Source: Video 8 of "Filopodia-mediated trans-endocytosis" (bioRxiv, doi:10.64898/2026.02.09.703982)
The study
The authors examine filopodia, thin actin-rich protrusions, at the contacts between neighbouring epithelial cells, mainly in monolayers of DCIS.com cells (a human breast cell line used as a model of ductal carcinoma in situ). They ask what happens where a filopodium meets the neighbouring cell and which membrane-associated proteins are present there.

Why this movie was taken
It belongs to a comparison of endocytic machinery components at these contacts. DCIS.com cells expressing lifeact-RFP (F-actin, magenta in the merge) were transiently transfected with caveolin-1-GFP (a caveolar protein, green in the merge), so the GFP level may differ between cells. No drug treatment is mentioned. Live Airyscan confocal imaging. Columns, left to right: Lifeact (grey), Caveolin1-GFP (grey), merge. Top row: whole field, scale bar 15 µm; bottom row: magnified view of the yellow box. The printed clock runs from 00:00 to 04:11, most likely min:s, over 30 frames (about 9 s apart if evenly spaced).

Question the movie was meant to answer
Where is caveolin-1 relative to actin protrusions at the cell-cell border, and how, if at all, does its distribution change over time?

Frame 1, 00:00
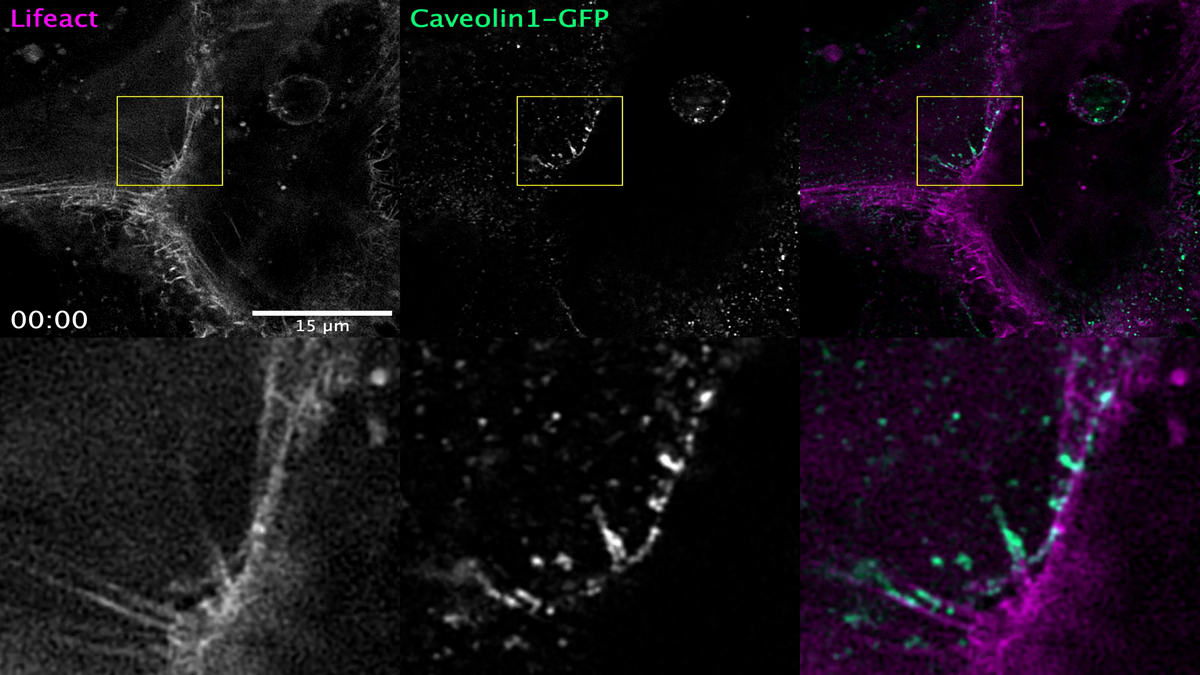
Epithelial neighbours in this DCIS.com monolayer are joined by contacts backed by cortical actin, and from these borders they extend filopodia, thin actin bundles that can press against or into the adjacent cell. Caveolin-1 is an integral membrane protein that, with cavins, builds caveolae: small plasma-membrane pits that, in other cells, flatten under tension [PMC11509677] and sometimes pinch off as vesicles [PMC7239661]. The experiment asks whether caveolin-1 gathers where a protrusion meets its neighbour, and whether it stays there.

Several cells meet here, with dense lifeact-labelled actin along their borders. In the magnified region, a few straight filopodia fan out from the contact over or into the upper-left cell. That cell carries scattered caveolin-1 puncta, while the cell across the border is nearly dark, apart from a round, actin-rimmed body of uncertain identity with puncta at its rim and inside. Caveolin-1 is already enriched as a beaded row along the contact, typically about 0.2 µm from the actin ridge toward the GFP-positive cell. Streaks lie along the long filopodia, and another caps the short filopodium, running roughly 1 µm beyond its last visible actin. Beyond the lower contact, a second beaded caveolin-1 line edges another cell opposite the actin spikes. The simplest reading is that the caveolin-1 lies in the receiving cell's membrane, drawn inward at and beyond the filopodia of its GFP-poor neighbour. Membrane ownership is not resolved, however, and one frame cannot distinguish stable caveolae from newly recruited or internalising ones.

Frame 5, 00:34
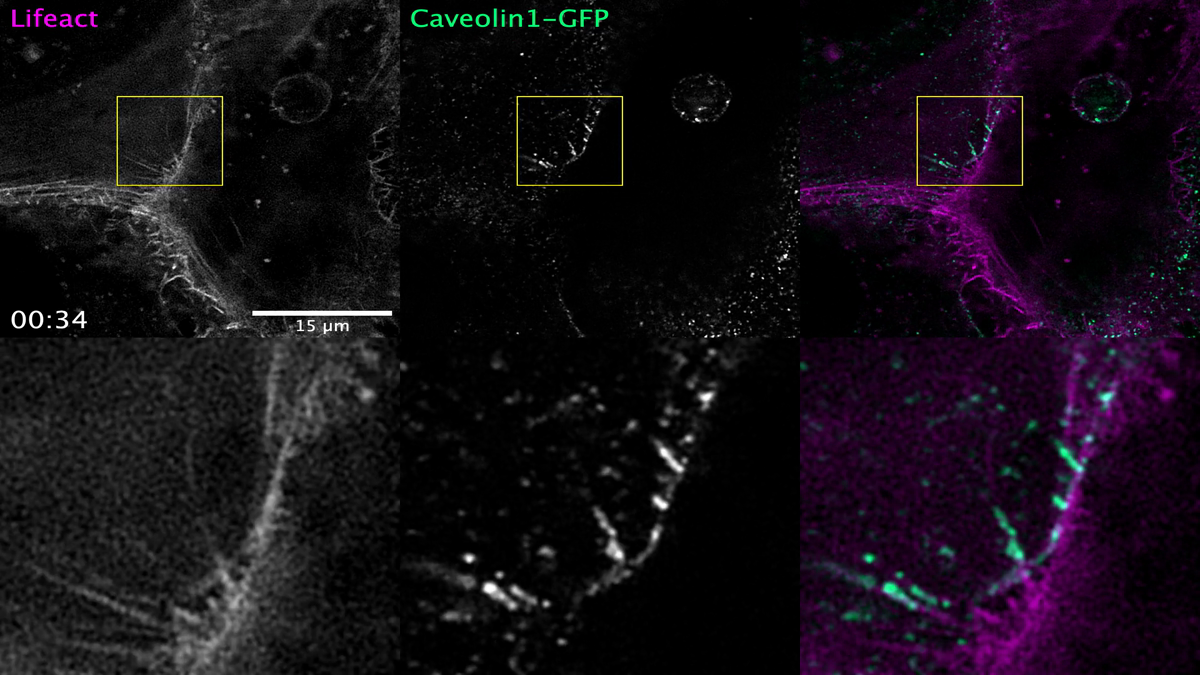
Caveolin-1 at the contact behaves as a persistent membrane population over these 34 seconds, while the actin and the freer caveolin-1 around it keep moving. The beaded row along the border and the oblique streak near the short filopodium remain in place throughout, whereas the scattered puncta inside the GFP-positive cell change position from frame to frame, as mobile carriers or puncta crossing the focal plane would.

The persistent pool still changes shape. Higher on the border, a compact caveolin-1 patch lengthens into a short rod pointing into the GFP-positive cell, and beside the long filopodia the signal becomes concentrated into brighter spots by about 00:25. The rod probably reflects receiving-cell membrane drawn out along a small protrusion, although no distinct actin core is resolved inside it; a caveolin-rich tubule is an alternative. The streaks' persistence argues against rapid wholesale internalisation, but does not exclude exchange of individual caveolae. At the lower border, actin protrusions bend and spread outward, so the contact itself is remodelling.

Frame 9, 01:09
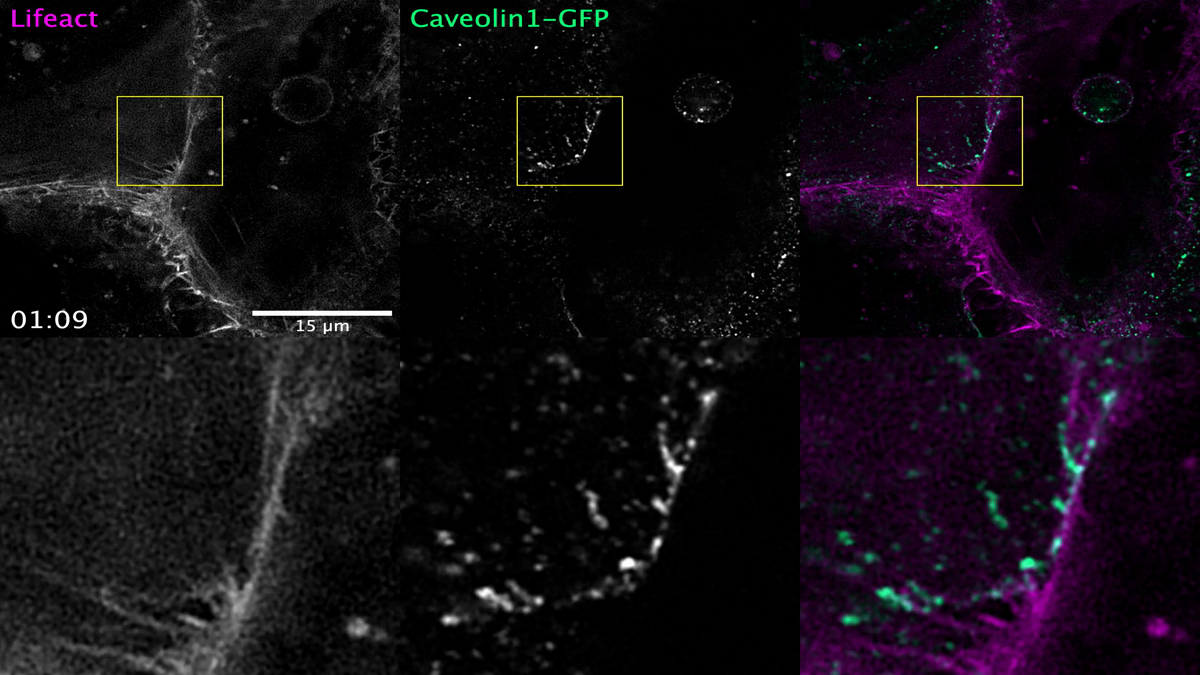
The contact is now losing the link to one of its caveolin-1 structures as the short filopodium beneath it retracts, while most of the border pool stays. The oblique streak that extends from this filopodium is joined to the border at 00:34. By 00:51 it is thinning just above a bright spot at its base, and by 01:00 a gap has opened. Between 00:34 and 01:09 the filopodium's visible actin shortens from about 1.1 to 0.8 µm. The bright spot remains at the actin tip and moves back with it, by about 0.3 µm. The rest of the streak is left about 1 µm inside the GFP-positive cell, shorter and bent, with no resolved actin beside it.

This fits a caveolin-rich membrane tubule continuing from the filopodium tip into the receiving cell and then severed as the filopodium withdraws, perhaps with filopodial material inside. Whether retraction caused the break is a guess, and a thin connection that is dim or out of focus would look the same, so internalisation is not proven. The earlier inference of persistence no longer holds for this streak.

Higher up, the rod stays anchored and curves into a beaded branch. The clusters by the long filopodia also persist, although the actin there dims and rearranges. Beyond the lower contact, a curved actin protrusion now reaches and runs along the beaded caveolin-1 line of the cell opposite.

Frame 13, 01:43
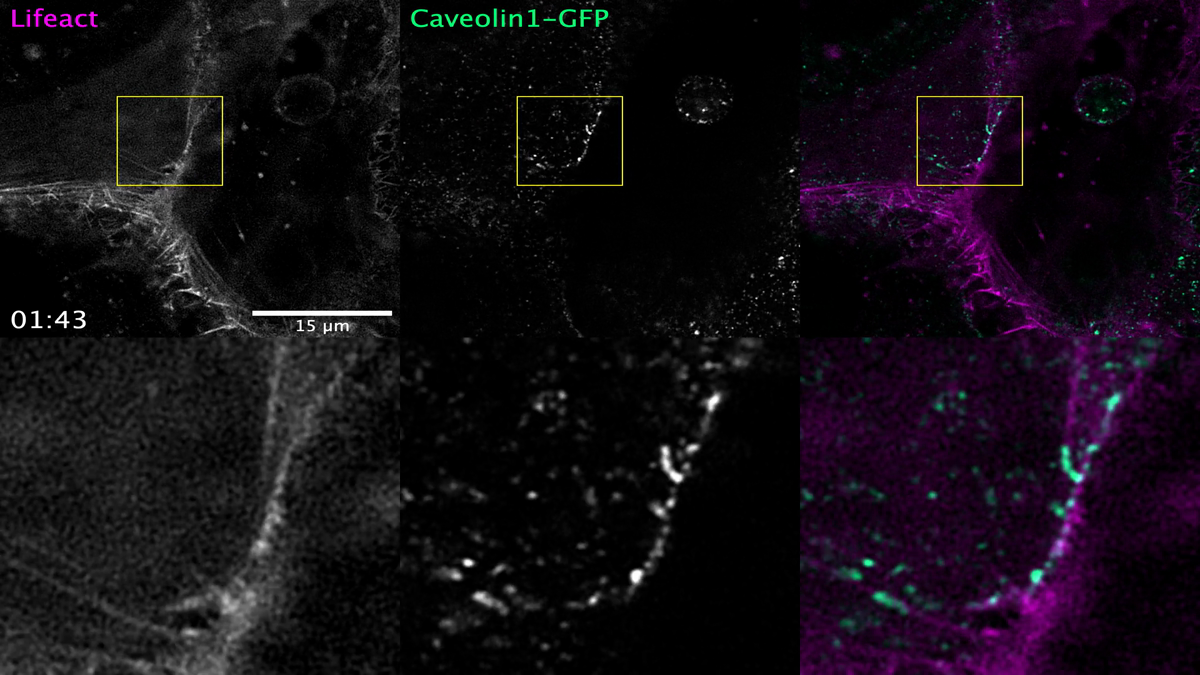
The caveolin-rich structures reaching into the GFP-positive cell are now being lost or remodelled, while the pool on the contact holds. The separated streak stays almost in place until 01:26, dims by 01:35 and is only faint puncta at 01:43. It shows no clear directed transport, so it could have broken up, been delivered elsewhere unseen or left the focal plane. Meanwhile the short filopodium shrinks to a stub of roughly half a micrometre, and the bright caveolin-1 spot follows its tip back to the border, so the two move together while the streak does not. The round body keeps its actin and caveolin-1 rim throughout, giving no sign of a large focus jump, but internalisation remains unproven.

At 01:17 the anchored branch sends a thin thread about 1.5 µm into the cell. By 01:26 the thread is gone, with small puncta near its former path, and the branch has become a short, bright hook. A membrane tubule that retracted or broke would explain this better than a stable filopodial sheath, as no actin core is visible along the thread.

Near the long filopodia, one caveolin-1 rod lies within about 0.2 µm of a dimming but still present filopodium, which carries a bright actin bead beside the rod at 01:26. The parallel rod has faded by 01:43. The beaded border row persists, so caveolin-1 loss is selective.

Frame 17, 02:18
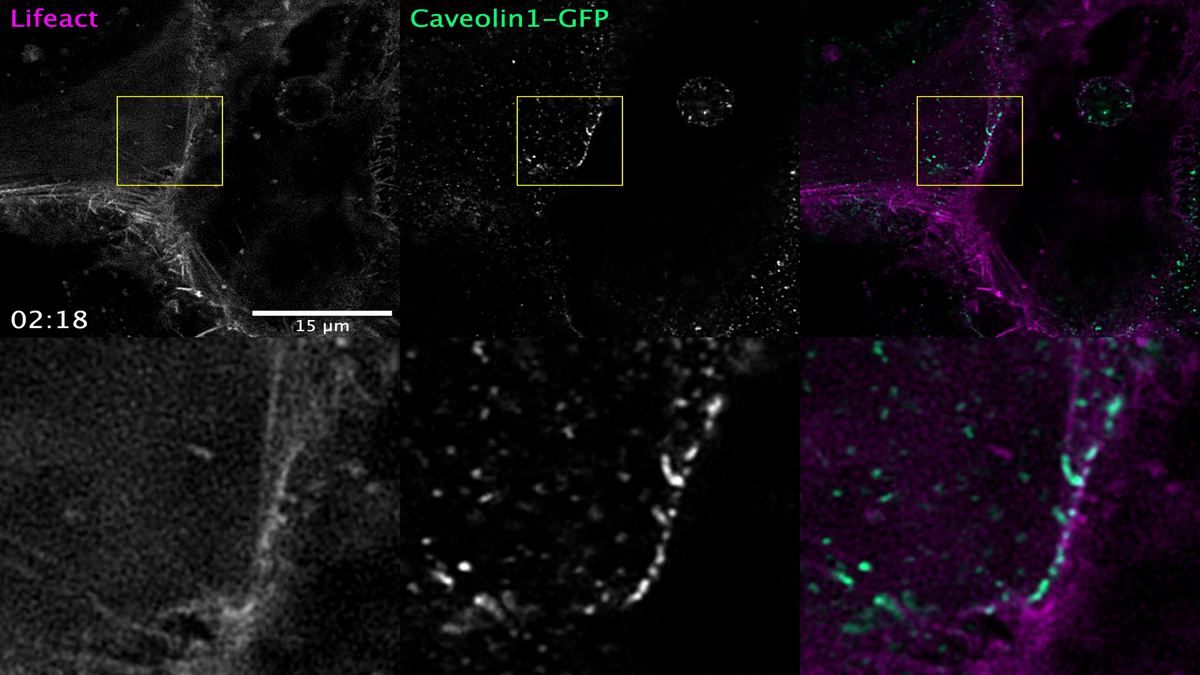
The contact is now rearranging its caveolin-1 along the membrane, with no visible net loss into the cell. The bright spot left where the short filopodium withdrew is still compact at 01:52. By 02:01 it has stretched into a short rod following the border, and at 02:18 it is a longer, beaded segment continuous with the row. Membrane that capped the filopodium could be merging back into the border, caveolae could be spreading or newly arriving, or a membrane fold could be turning into the imaging plane; this movie cannot separate these.

Higher up, the hook stays anchored and sends out no new long thread. A second arm toward the border becomes clearer, making it V-shaped. Its inner arm is roughly in line with a second actin strand that forks from the border, so the hook may trace a membrane edge or fold at this fork.

The long actin filopodia below have dimmed and shifted rather than vanished: a faint bundle still runs under the main caveolin-1 cluster at 02:18, so the two remain associated. The cluster itself splays out. Below the bright border segment, actin arms enclose a dark pocket over 1 µm long, with caveolin-1 beads along the arm facing the GFP-positive cell. A short actin rod about 2 µm inside the border at 02:09 has turned sharply by 02:18. It is probably a mobile actin structure rather than a filopodium, so its lack of caveolin-1 says little about the contact.

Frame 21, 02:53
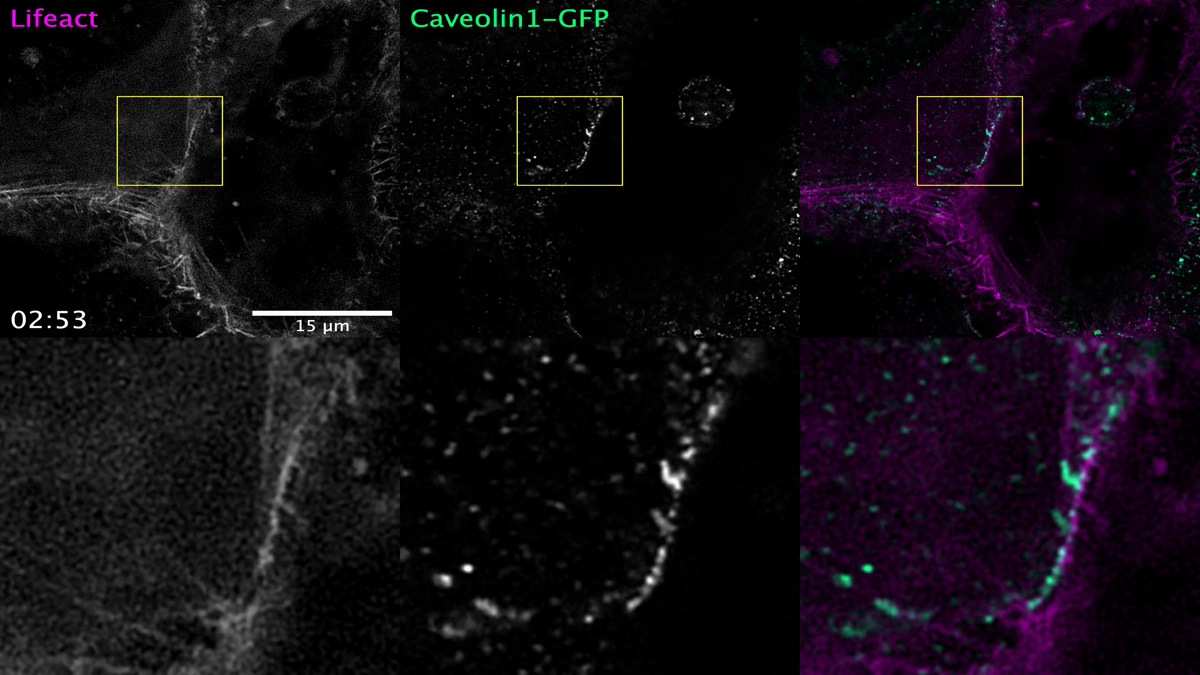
The contact now holds its caveolin-1 in a largely stable arrangement while filopodia around it turn over. The beaded border row, including the segment that spread earlier, keeps its place through 02:53. The hook also remains anchored, but its narrow curve thickens into a compact patch in the last frame, probably as a membrane fold collapses or tilts. Just below it, a short oblique spur persists, pointing into the GFP-positive cell without a resolved actin core.

From about 02:35 a new, thin oblique filopodium rises from the lower end of the border into the GFP-positive cell. It has little caveolin-1 along most of its length, so a filopodium crossing this membrane need not be lined by it. The faint long filopodium persists too, still running through its caveolin-1 cluster, and no cluster shows inward transport.

Cortical actin sharpens into a narrow line beside the row, and short spikes become clearer on its GFP-poor side, with no matching caveolin-1 lining. If these protrude from the GFP-positive cell, its caveolin-1 is largely excluded from them, which would favour a receiving-membrane location. They could instead be roots of the neighbour's own protrusions.

At the lower-left contact, by 02:53, several filopodia end at caveolin-1 spots in the facing cell, much brighter than the surrounding puncta. There the protein sits at the filopodial tip, the place expected for a membrane dent, though whose membrane carries it is not resolved.

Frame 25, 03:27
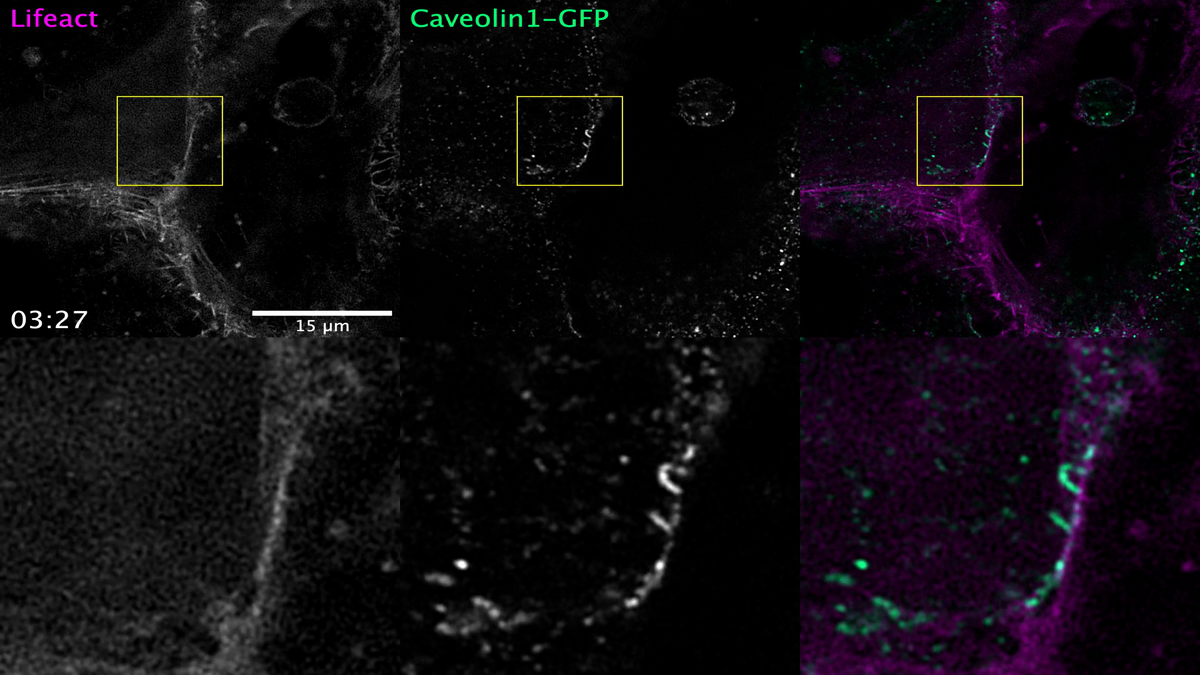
The GFP-positive cell keeps two caveolin-1-rich projections anchored at the contact, and they flex rather than detach. The compact patch seen at 02:53 reopens into a hook by 03:10 and is a rounded C about 1 µm across at 03:27, so its thickening was reversible and more likely a tilt or bend than a collapse. The spur below sharpens into a straight rod, still touching the border. No filopodium is resolved inside either, so both look more like tubules or folds than sheaths around active filopodia, although a thin bundle could go undetected.

Meanwhile the new oblique filopodium and the faint long one are visible until about 03:10, then can no longer be separated from background at 03:27. The spikes on the GFP-poor side also fade and the cortical actin becomes a smoother line. The clusters along the long filopodium stay, without visible inward transport, so caveolin-1 briefly outlasts the visible actin. Lifeact is dimming across the whole field, however, and thin bundles may simply have dropped below detection. The uppermost beads of the border row blur and dim, which may be a tilt or focus effect.

At the lower-left contact the caveolin-1 caps stay at the filopodial tips, while the filopodium reaching farthest down straightens behind its cap. A tip-associated pool can therefore remain for tens of seconds.

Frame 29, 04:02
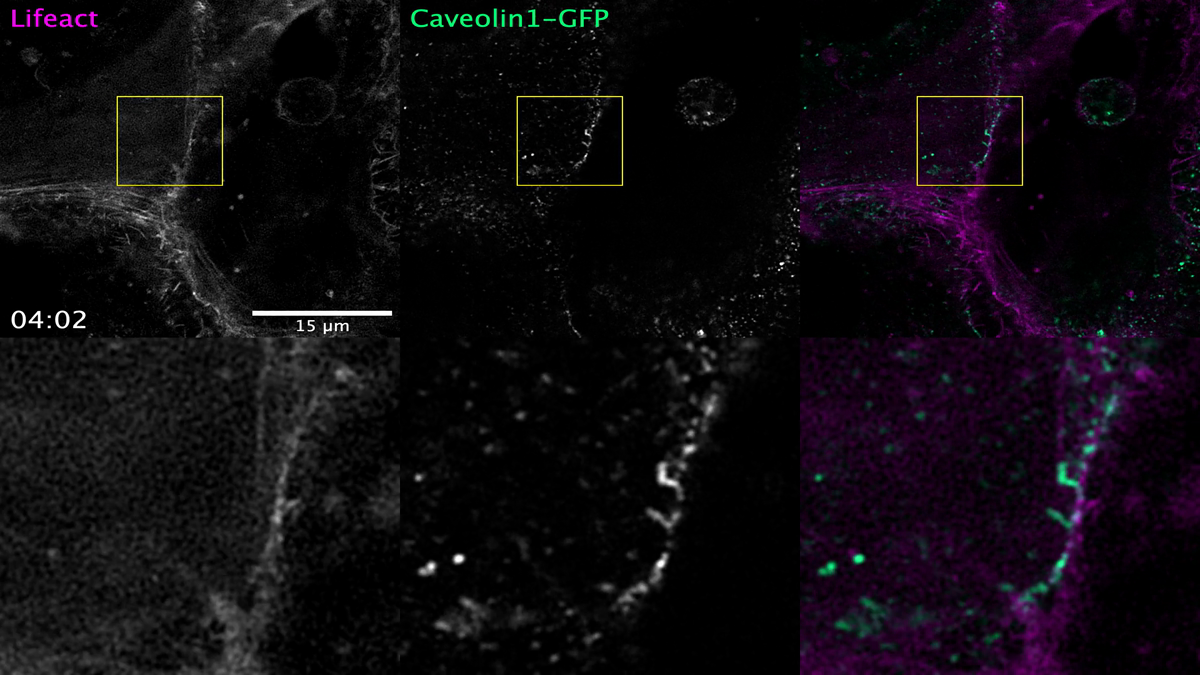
The border keeps its caveolin-1 projections anchored while the clusters beside the former long filopodia appear to thin out. The hook loses its rounded C shape and is an angular bracket by 04:02, and the straight spur below it still touches the contact. Neither has lengthened or separated, so both probably remain continuous with the surface as flexible tubules or folds. The uppermost beads sharpen again into a row along the membrane, so their earlier blurring was probably a tilt or focus effect rather than loss.

Near the former filopodia, a short rod condenses into adjoining spots by 03:45, beside a bright spot that hardly moves. The zigzag cluster below fades to a diffuse patch. No carriers can be followed leaving it, so dispersal, internalisation and movement out of focus all remain possible.

Small actin spikes reappear on the GFP-poor side without matching caveolin-1 streaks. At the lower-left contact, by contrast, the filopodia keep caveolin-1 caps exactly at their tips in the facing cell, and a straight one carries a bright cap with a second spot just beyond it by 04:02. Caveolin-1 is thus selective for where a protrusion ends rather than following all actin.

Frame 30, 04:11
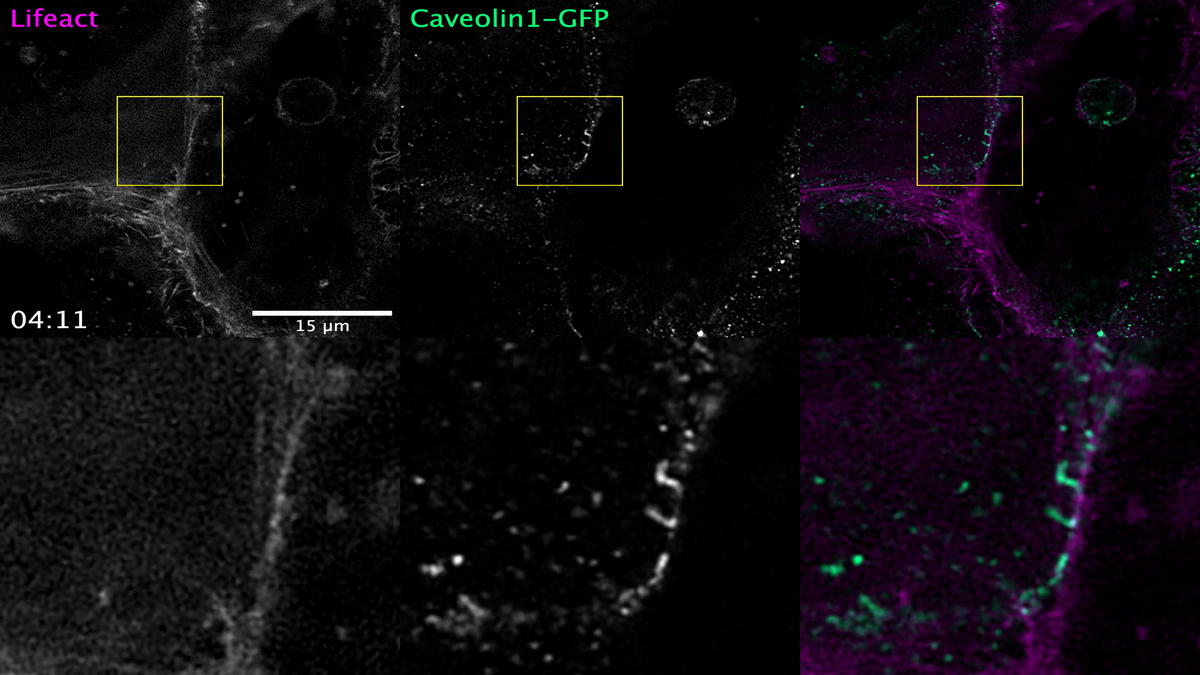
The contact ends the movie with its caveolin-1 still held at the membrane. The hook and the spur below it both remain attached to the border, and the spur's base again brightens into a small foot where it meets the cortical actin. This supports continuity with the surface rather than pinching off. On the GFP-poor side, the small actin spike has gone and the cortex is again a smoother line, so actin protrusions here turn over within tens of seconds while the neighbouring caveolin-1 structures stay.

The zigzag cluster near the former filopodia is sharper again, so its fading at 04:02 was at least partly a focus or tilt effect, not clear dispersal. New short puncta inside the GFP-positive cell cannot be traced back to the contact. At the lower-left contact three filopodia still end in caveolin-1 caps, which have hardly moved since about 02:53.

Over four minutes, then, caveolin-1 mostly forms an anchored, flexing membrane population, probably in the receiving cell, and at some filopodia it marks the tip. One streak separated as its filopodium retracted, but internalisation was never demonstrated.

